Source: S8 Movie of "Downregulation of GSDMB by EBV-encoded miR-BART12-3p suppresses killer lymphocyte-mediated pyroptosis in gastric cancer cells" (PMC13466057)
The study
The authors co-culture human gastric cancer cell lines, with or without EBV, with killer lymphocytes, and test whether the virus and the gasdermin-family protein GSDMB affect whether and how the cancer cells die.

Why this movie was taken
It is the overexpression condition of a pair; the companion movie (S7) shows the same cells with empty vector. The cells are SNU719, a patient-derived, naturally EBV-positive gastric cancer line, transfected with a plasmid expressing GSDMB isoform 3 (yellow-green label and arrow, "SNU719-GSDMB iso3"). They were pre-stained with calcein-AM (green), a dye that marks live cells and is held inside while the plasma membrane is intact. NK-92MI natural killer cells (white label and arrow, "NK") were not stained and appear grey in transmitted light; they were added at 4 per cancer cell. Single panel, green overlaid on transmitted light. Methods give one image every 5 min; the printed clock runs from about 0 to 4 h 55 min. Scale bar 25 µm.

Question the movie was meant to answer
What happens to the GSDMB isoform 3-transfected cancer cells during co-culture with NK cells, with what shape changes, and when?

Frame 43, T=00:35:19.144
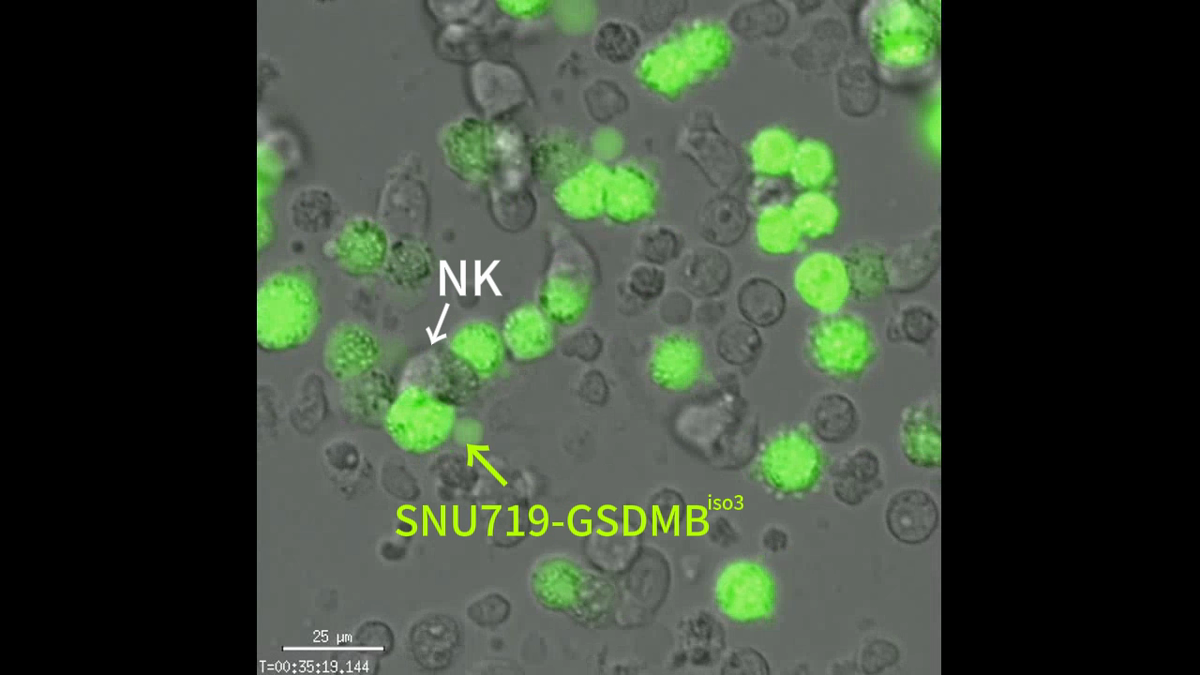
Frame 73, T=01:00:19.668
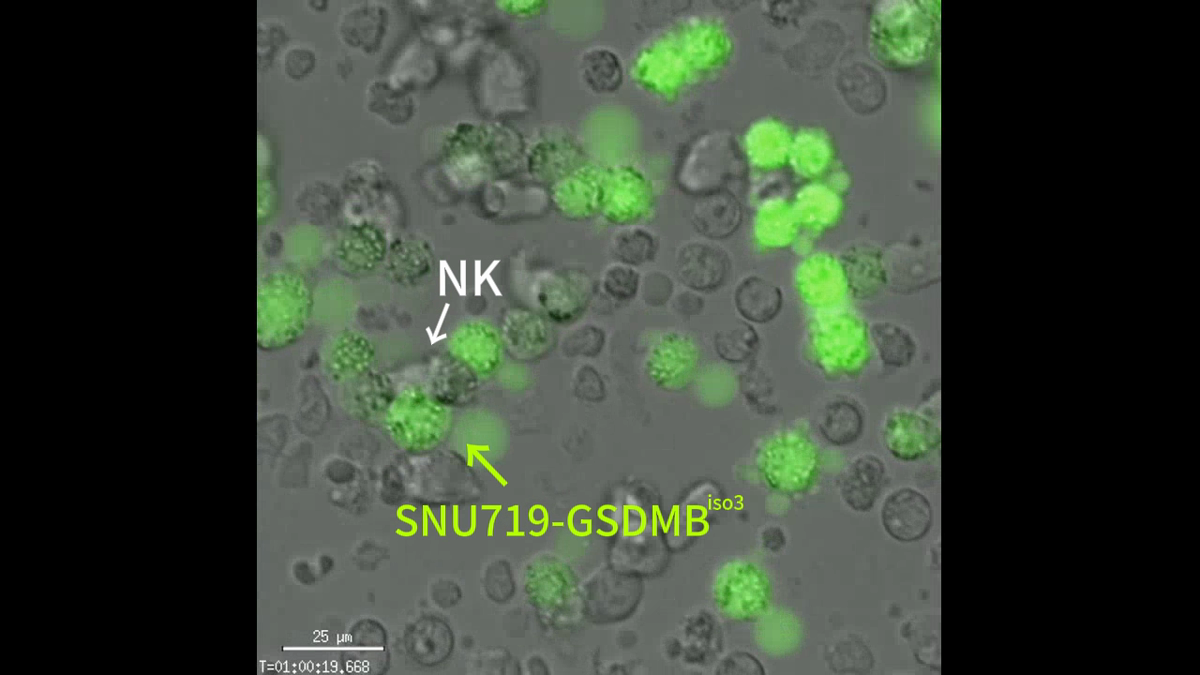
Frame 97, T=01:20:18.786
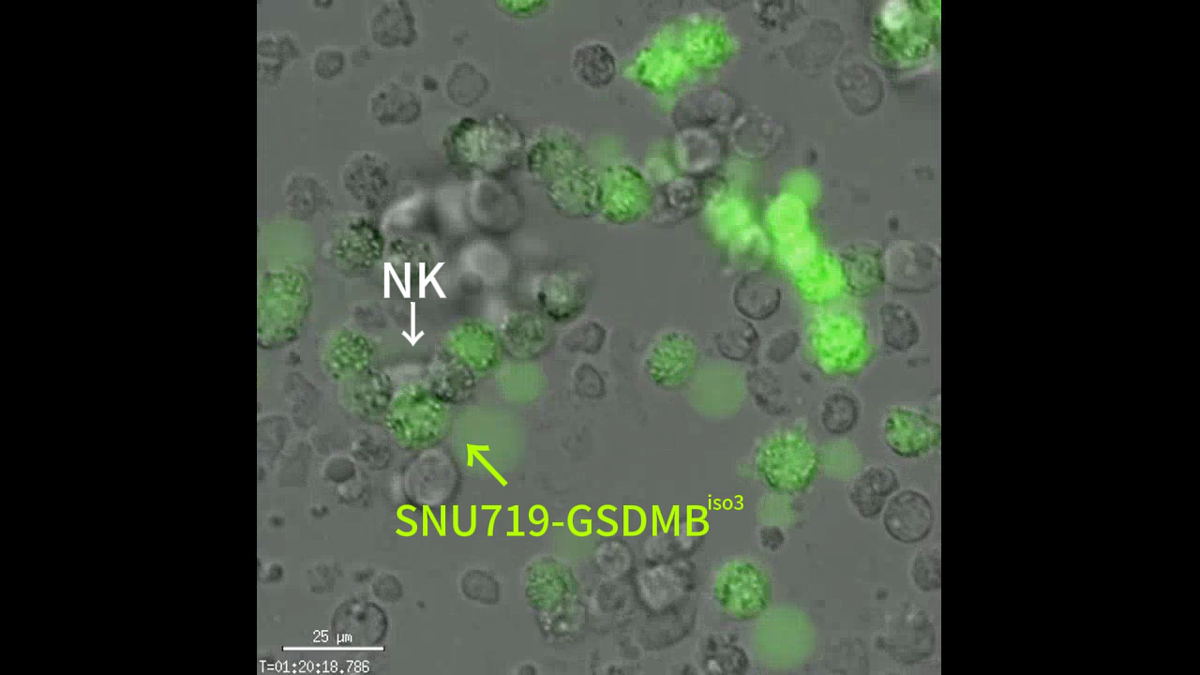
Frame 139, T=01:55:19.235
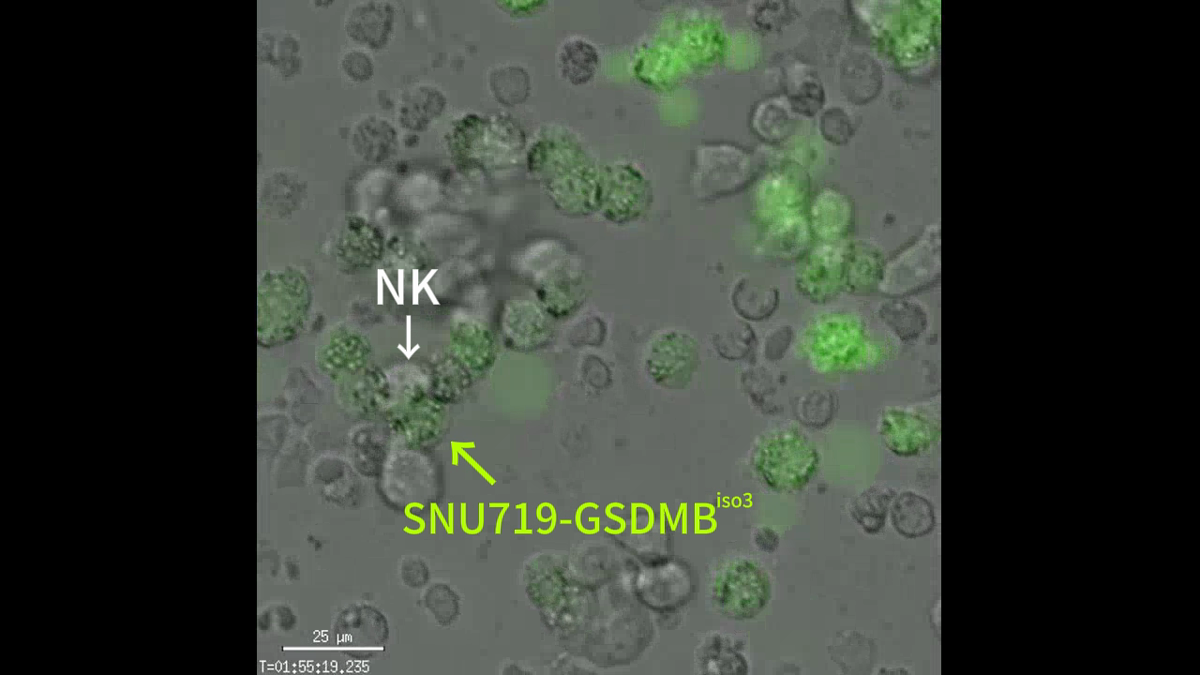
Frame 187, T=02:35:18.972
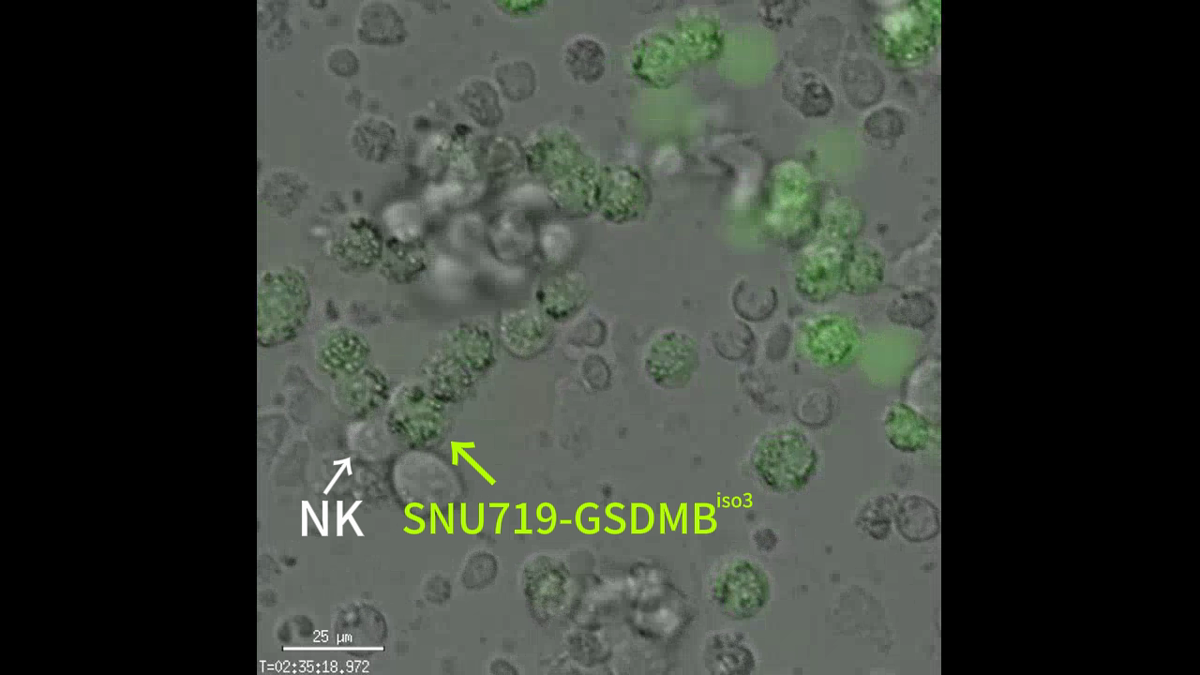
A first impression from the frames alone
Balloons hold calcein for tens of minutes, although gasdermin or perforin pores should pass such a small dye. Seen: smooth spheres grow and pale slowly for about 30 min to over an hour, then most vanish within one 5-min interval. Known: calcein is far smaller than a mature gasdermin or perforin pore. Inference: the ballooning membrane may have few, small, transient or repaired pores that pass mainly ions and water, so lysis is a separate later step. The slow swelling could then be a sublytic stage that some cells might survive. Ordinary alternatives are low pore number combined with dilution, or slow bleaching.

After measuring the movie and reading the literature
Dying cells' balloons hold dye until they burst
In six of six cancer cells followed during killer-cell attack, a balloon full of a small dye swelled for about 50 to 95 minutes before the dye was lost within 5 to 10 minutes; in four of the six the paling before that was more dilution than loss, and in two it was more loss than dilution.

The tests that would settle this, an impermeant dye, calcium, z-stacks, a pore-dead isoform and a matched bleaching control, cannot be run on these movies. What follows is a dye balance from a compressed overlay.

When NK cells attack SNU719 cells carrying GSDMB isoform 3, the six cells I followed each push out a smooth green balloon that grows to 8-10 um radius over 50-95 min and pales as it grows. Its green then vanishes in one 5-min step in four cells and two in the others. The body falls in the same step in those four; in E the balloon halves before the body changes, and in B the body falls first. The first reader's description is right. These cells were picked because their balloons vanish, so the count is not a field rate.

Is the paling leak or dilution? In C, D, E and F total volume rose 2.2-2.7-fold and summed dye fell 22-52%; dilution is the larger part. In A and B, in a touching chain, dye fell 61-64% and loss is the larger part. Non-ballooning vector cells in S7 fade by 1.6-2.0% per minute, so C-F (0.4-1.0) need no leak, but exposure may differ and those cells may lose dye themselves. Against corpse residue in the same movie (about 0.5-0.7), only C and F show no excess. Thickness-weighted sums and a steeper display gamma both give greater losses.

With assumed geometry, one always-open pore of 5-9 nm radius would empty a cell at 4-19% per minute, or 2-5 if cytosolic diffusion is slower. C-F therefore suggest less than one full-size open pore on average; A and B do not. Whether pores are small, brief, repaired or irrelevant is untested, as is gasdermin B against perforin or pump failure. Nothing here supports survival.

In AGS-EBV cells with isoform 3, four isolated balloons grew while paling; three were lost in one step and one outlasted its track. AGS cells and the miRNA-inhibitor movie look alike by eye. The SNU719 vector movie fades without comparable balloons; the AGS-EBV vector movie was too crowded to test.

The source paper shows balloon stills, percentages and LDH, but no dye trace or lifetime in what I read. Swelling before small-dye permeability, then sudden rupture, is already published for gasdermin D in macrophages (PMC6294780). What is left is a longer example in GSDMB cells under NK attack, clear in four of six.

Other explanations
1. Ordinary open pores with slow leak (the first reader's refuter): for, summed dye falls in 6 of 6, and loss exceeds dilution in A and B; against, loss in C-F is within S7 fading and rupture is far faster. About 20% for C-F, 55% for A and B. Not excluded without an impermeant dye.
2. Bleaching or dye efflux: surely contributes, since non-ballooning S7 cells fade as fast or faster than C-F; cannot by itself give growth or the abrupt step. It may also hide how little real leak there is.
3. Sealed balloon: against, balloon dye rises 10-12-fold in C and E during growth and both compartments empty together in 4 of 6; for, in E the balloon halves before the body changes, and ratios drift above 1 in B, E, F. About 10%, chiefly late in E.
4. Perforin damage or pump failure rather than gasdermin drives swelling: cannot be told apart here; about 40-45%.
5. Focus loss rather than bursting: body drops in the same image in 4 of 6 and no blur remains. About 5%.
6. Display or compression: background steady, but gamma is unknown and chroma blocks are visible; cannot create the steps, can alter the balance.

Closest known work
Nearest: PMC6294780 (opened). Macrophages, gasdermin D: swelling by 30-50% and calcium entry come minutes before entry of 400-600 Da dyes; the authors infer restrictive pores, then sudden rupture. Same: swelling before small-dye permeability, separate rupture, same inference. Differs: inflammasome trigger, up to 20 min, dye entry tested directly. Left as new: GSDMB isoform 3 cells under NK attack, 50-95 min, larger volume gain, loss of preloaded dye measured, in six cells, without proof of permeability.
PMC8748731 (opened, keyword passages): gasdermin D pores open and close in tens of seconds.
PMC9754625 (opened, keyword passages): ballooning persists with LDH retained when NINJ1 is lost or glycine added, yet cells lose viability, which speaks against balloon-stage survival.
PMC10154425 (opened, keyword passages): GSDMB fragments cause swelling, LDH release and PI uptake; no dye retention in the passages read.
PMC8293990 (abstract only): osmotic pressure and blebbing in pyroptotic astrocytes.

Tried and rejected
Survivable sublytic stage: no support; 6 of 6 measured cells lost their dye abruptly, but they were chosen for that, so survivors elsewhere are not excluded. 'Dye-tight in all cells': rejected, A and B go against it. Fits after rupture (A from 90, C from 95, E from 150 min) locked on neighbours or nothing and were dropped. A first S7 region was on an attacked chain, redone. The S6 arrowed-cell balloon track fails after 70 min. The uppermost pair, S14 and S1 were not quantified, and Fig 6 was not opened, for lack of remaining calls.

